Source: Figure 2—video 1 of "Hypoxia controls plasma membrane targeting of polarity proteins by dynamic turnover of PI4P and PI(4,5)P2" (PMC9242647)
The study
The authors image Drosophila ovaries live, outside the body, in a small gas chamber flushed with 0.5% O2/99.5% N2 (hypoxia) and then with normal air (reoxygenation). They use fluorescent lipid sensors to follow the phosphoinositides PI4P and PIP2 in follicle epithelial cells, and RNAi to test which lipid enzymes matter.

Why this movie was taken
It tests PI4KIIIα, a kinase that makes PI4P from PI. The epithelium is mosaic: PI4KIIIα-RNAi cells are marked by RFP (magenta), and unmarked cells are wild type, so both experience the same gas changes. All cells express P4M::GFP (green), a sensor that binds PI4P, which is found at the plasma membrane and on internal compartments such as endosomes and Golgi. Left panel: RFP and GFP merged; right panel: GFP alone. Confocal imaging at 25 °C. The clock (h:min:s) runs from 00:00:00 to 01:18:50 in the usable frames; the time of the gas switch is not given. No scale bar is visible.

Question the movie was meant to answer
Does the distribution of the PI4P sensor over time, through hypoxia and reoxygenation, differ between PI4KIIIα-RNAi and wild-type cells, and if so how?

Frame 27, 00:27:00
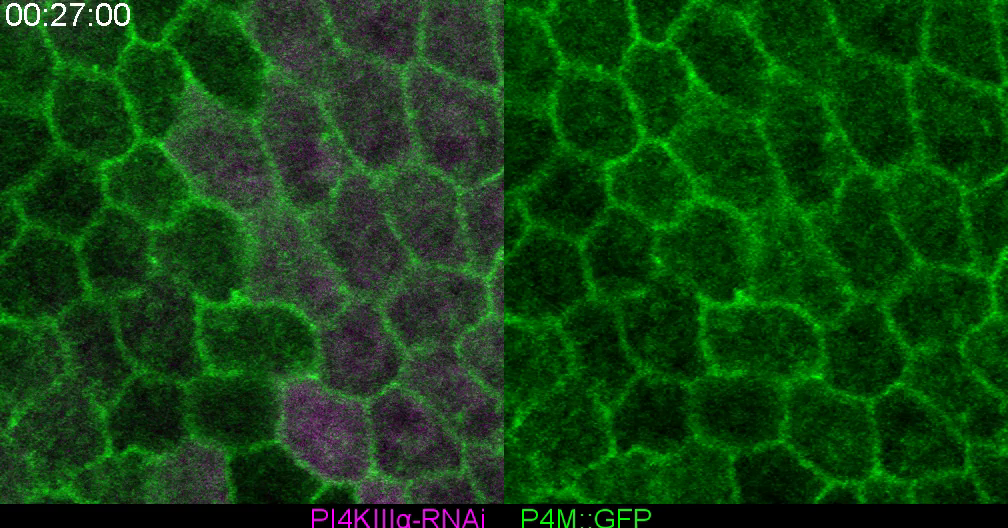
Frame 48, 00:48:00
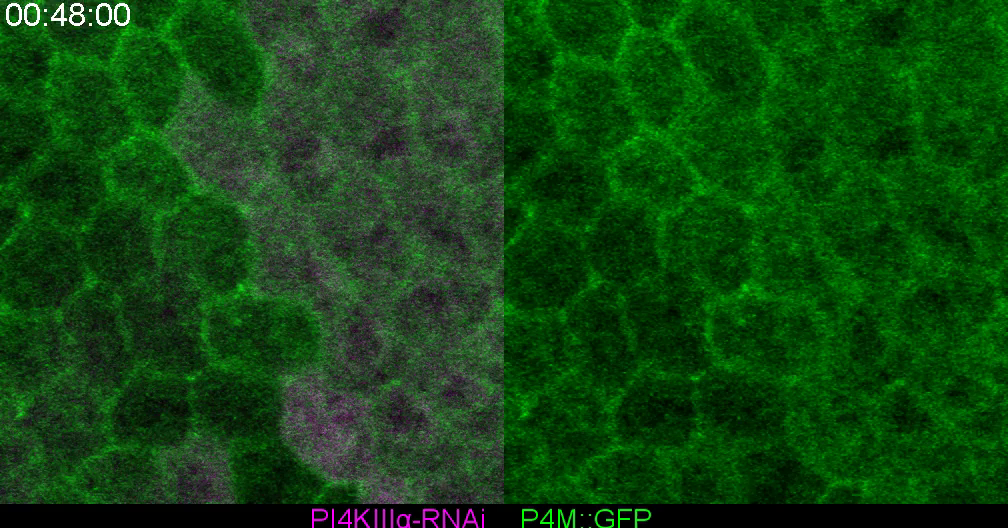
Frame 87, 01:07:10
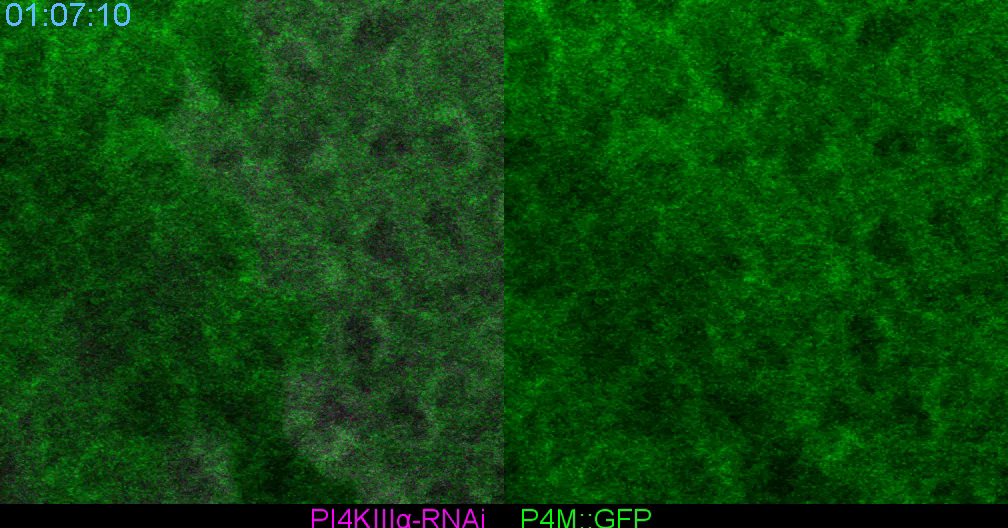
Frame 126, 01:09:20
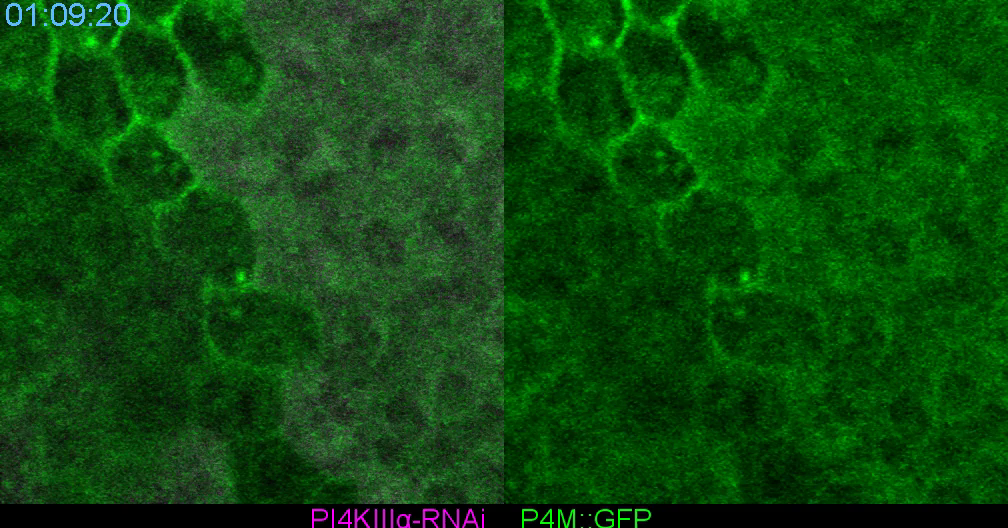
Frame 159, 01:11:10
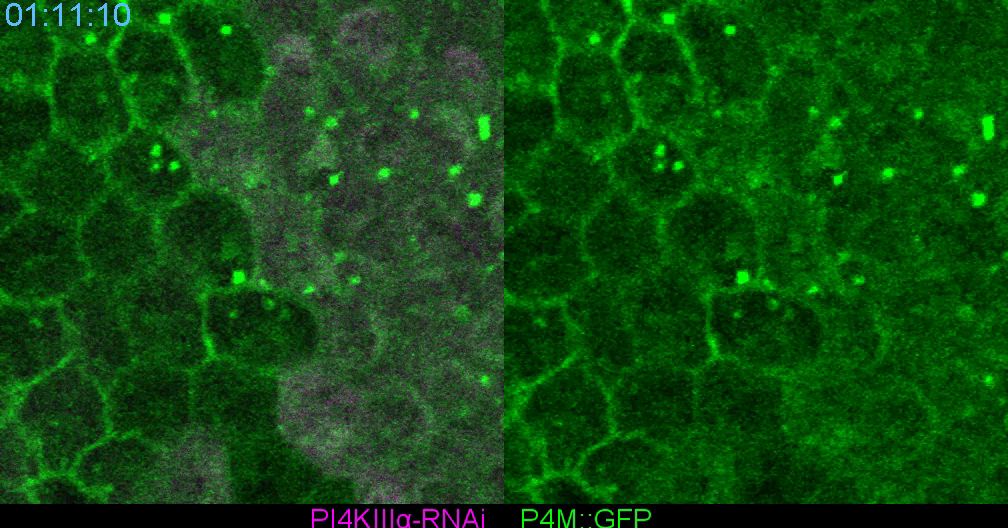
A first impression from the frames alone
Nuclei go beyond equalising and exclude both proteins, then lose these dark cores before RFP refills. Seen: from about 00:33, and strongly from 00:48 to 01:09, compact dark areas, smaller and less regular than the starting nuclei, lack both RFP and P4M::GFP. Around 01:10:20 to 01:11:10 they become paler, rounded discs, and only later fill with RFP. Established: energy loss or hypoxia can compact chromatin in other cells, partly through ion and polyamine release from ATP. Inference: failed import alone should even out RFP, not exclude it, so chromatin compaction or a crowded nuclear interior may be reversing as an early step of recovery, before import. Nucleoli unmasked by loss of nuclear RFP, or a barrier to nuclear entry, are alternatives.

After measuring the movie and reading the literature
Dark nuclear patches appear during low oxygen
In one movie of fly egg-chamber cells starved of oxygen, part of almost every measured nucleus holds less of two fluorescent proteins than the rest; the patches are real, but whether they are collapsed chromatin or a dense body such as the nucleolus is untested.

Under low oxygen the red marker of the RNAi cells leaves the nucleus and fills the cell. The first reader saw nuclei with cores dark in both colours and proposed that chromatin compacts, then loosens before import resumes. No DNA, histone or nucleolar marker was imaged, so that mechanism cannot be tested here.

The patches are real in this movie. Each image is repeated about three times, so only distinct images were averaged. Patches defined on half of the late-hypoxia images held up on the other half in 12 of 13 nuclei: GFP 0.69 and RFP 0.84 of cytoplasm, with matching maps (r=0.80). Exclusion is partial. The patches cover 4-40% of the nuclear outline; the rest sits at 1.07 (RFP) and 1.00 (GFP). RFP therefore does equalise outside the patches. Wild-type cells show similar GFP patches, so the knockdown is not needed.

The proposed order is weak. GFP contrast halves before detectable RFP refill in 8 of 12 nuclei and after it in 4; without two implausible traces it is 6 of 10. RFP patches still show while refilling has begun.

Whether the structure pre-exists is unsettled. For: the late pattern predicts the refilled pattern of the same nucleus in the main movie (0.65 against 0.31, 13 nuclei) and in other11, and dark central discs are visible before and after hypoxia in other5. Against: end matching failed in two of four movies and start matching in three of four, including the main one, and in the main movie the core is mostly no longer darker than its nucleus after refill (1.05).

The core dark in both colours appears in none of five other movies. RFP alone is uneven in 36 of 37 nuclei of four movies, but by a selected-patch measure with drifting masks. PLC-PH::GFP enters nuclei, while P4Mx2::GFP is kept out of whole nuclei in three movies, perhaps because it is larger (inference).

I narrowly prefer unmasking of a dense compartment, nucleolus and/or packed chromatin, by loss of import (0.45) over hypoxic chromatin condensation as the main cause (0.4); they can coexist. Condensation is well known in anoxia and ATP depletion, and nucleoli also become denser under ATP depletion. The paper's text, as searched, does not mention the patches and Figure 2 does not plot them, though they are visible in panel A. This is a modest new case of a known kind.

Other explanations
1. Reversible hypoxic chromatin condensation as the main cause (about 0.4). FOR: known under anoxia or ATP depletion; irregular cores; contrast deepens from frames 27-34 to 66-108 (GFP core/rest 0.79 to 0.69) and eases after air; RFP core/rest ends at 1.05. AGAINST: no chromatin signal; layout still predicts the refilled pattern in 13 main-movie nuclei; the deepening can come from 4 px drift or fading residual nuclear RFP; refilling RFP may mask a core. It can coexist with the best explanation.

2. Barrier to nuclear entry (about 0.05 here). FOR: P4Mx2::GFP is dark over whole round nuclei in 3 movies (other6, other11, other14), as a larger tandem probe would be (size is inference). AGAINST in this movie: P4M::GFP outside the cores equals cytoplasm (1.00).

3. Noise, focus, bleed-through or display scaling (about 0.1). AGAINST: held-out measurement; both channels agree; GFP blobs occur in WT cells without RFP; refilled nuclei with RFP 5.75x cytoplasm have GFP 0.96x, so red-to-green leakage is small. FOR: the movie is display-scaled and merged; focus changes cannot be excluded; green-to-red leakage was not tested and could lower RFP in the cores.

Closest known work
NEAREST: PMC1343549 (opened at passages). C. elegans anoxia condenses interphase chromatin, and it cites the same in Drosophila and zebrafish embryos, including Foe & Alberts 1985 (title: reversible chromosome condensation induced in Drosophila embryos by anoxia). Same: oxygen loss, nuclear reorganisation, fly. Differs: embryos, chromatin imaged directly. Foe & Alberts itself was not found by search and not read.

What is left as new: partial exclusion of two soluble proteins from nuclear sub-regions in live adult follicle cells, seen in 12 of 13 nuclei of one movie.

- PMC4635527 (opened at passages): oxygen/nutrient deprivation reversibly compacts chromatin in HL-1 cells without significant nuclear volume change; ATP and polyamines implicated. Mammalian, DNA imaging.
- PMC3694102 (opened at passages): HeLa chromatin compacts within 10 min of ATP depletion and reverses within 10 min. No protein exclusion measured in the passages read.
- PMC6679011 (opened at passages): HeLa nucleoli gain refractive index relative to cytoplasm and nucleoplasm under ATP depletion. Fits a denser nucleolus; not fly, not hypoxia.
- PMC2660426 (not opened, search result only): mobility of inert fluorescent proteins and chromatin density.

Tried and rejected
- Cores as shrunken nuclei: rejected, they are sub-regions of the outline.
- Fixed-mask comparison across time in other movies: unreliable where the field drifts (in other14 the masks give RFP core/cytoplasm 0.57 at the start, so they are off the nuclei).
- Shift-tolerant matching with mismatched controls: positive control worked (0.88 vs 0.56, n=13), but start matching failed in 3 of 4 movies and end matching in 2 of 4.
- 'Darkest 15%' as a test for baseline cores: rejected, it also selects blurred nuclear edges (relative depth below 1 in most sets).
- One script ran out of memory and was rerun.

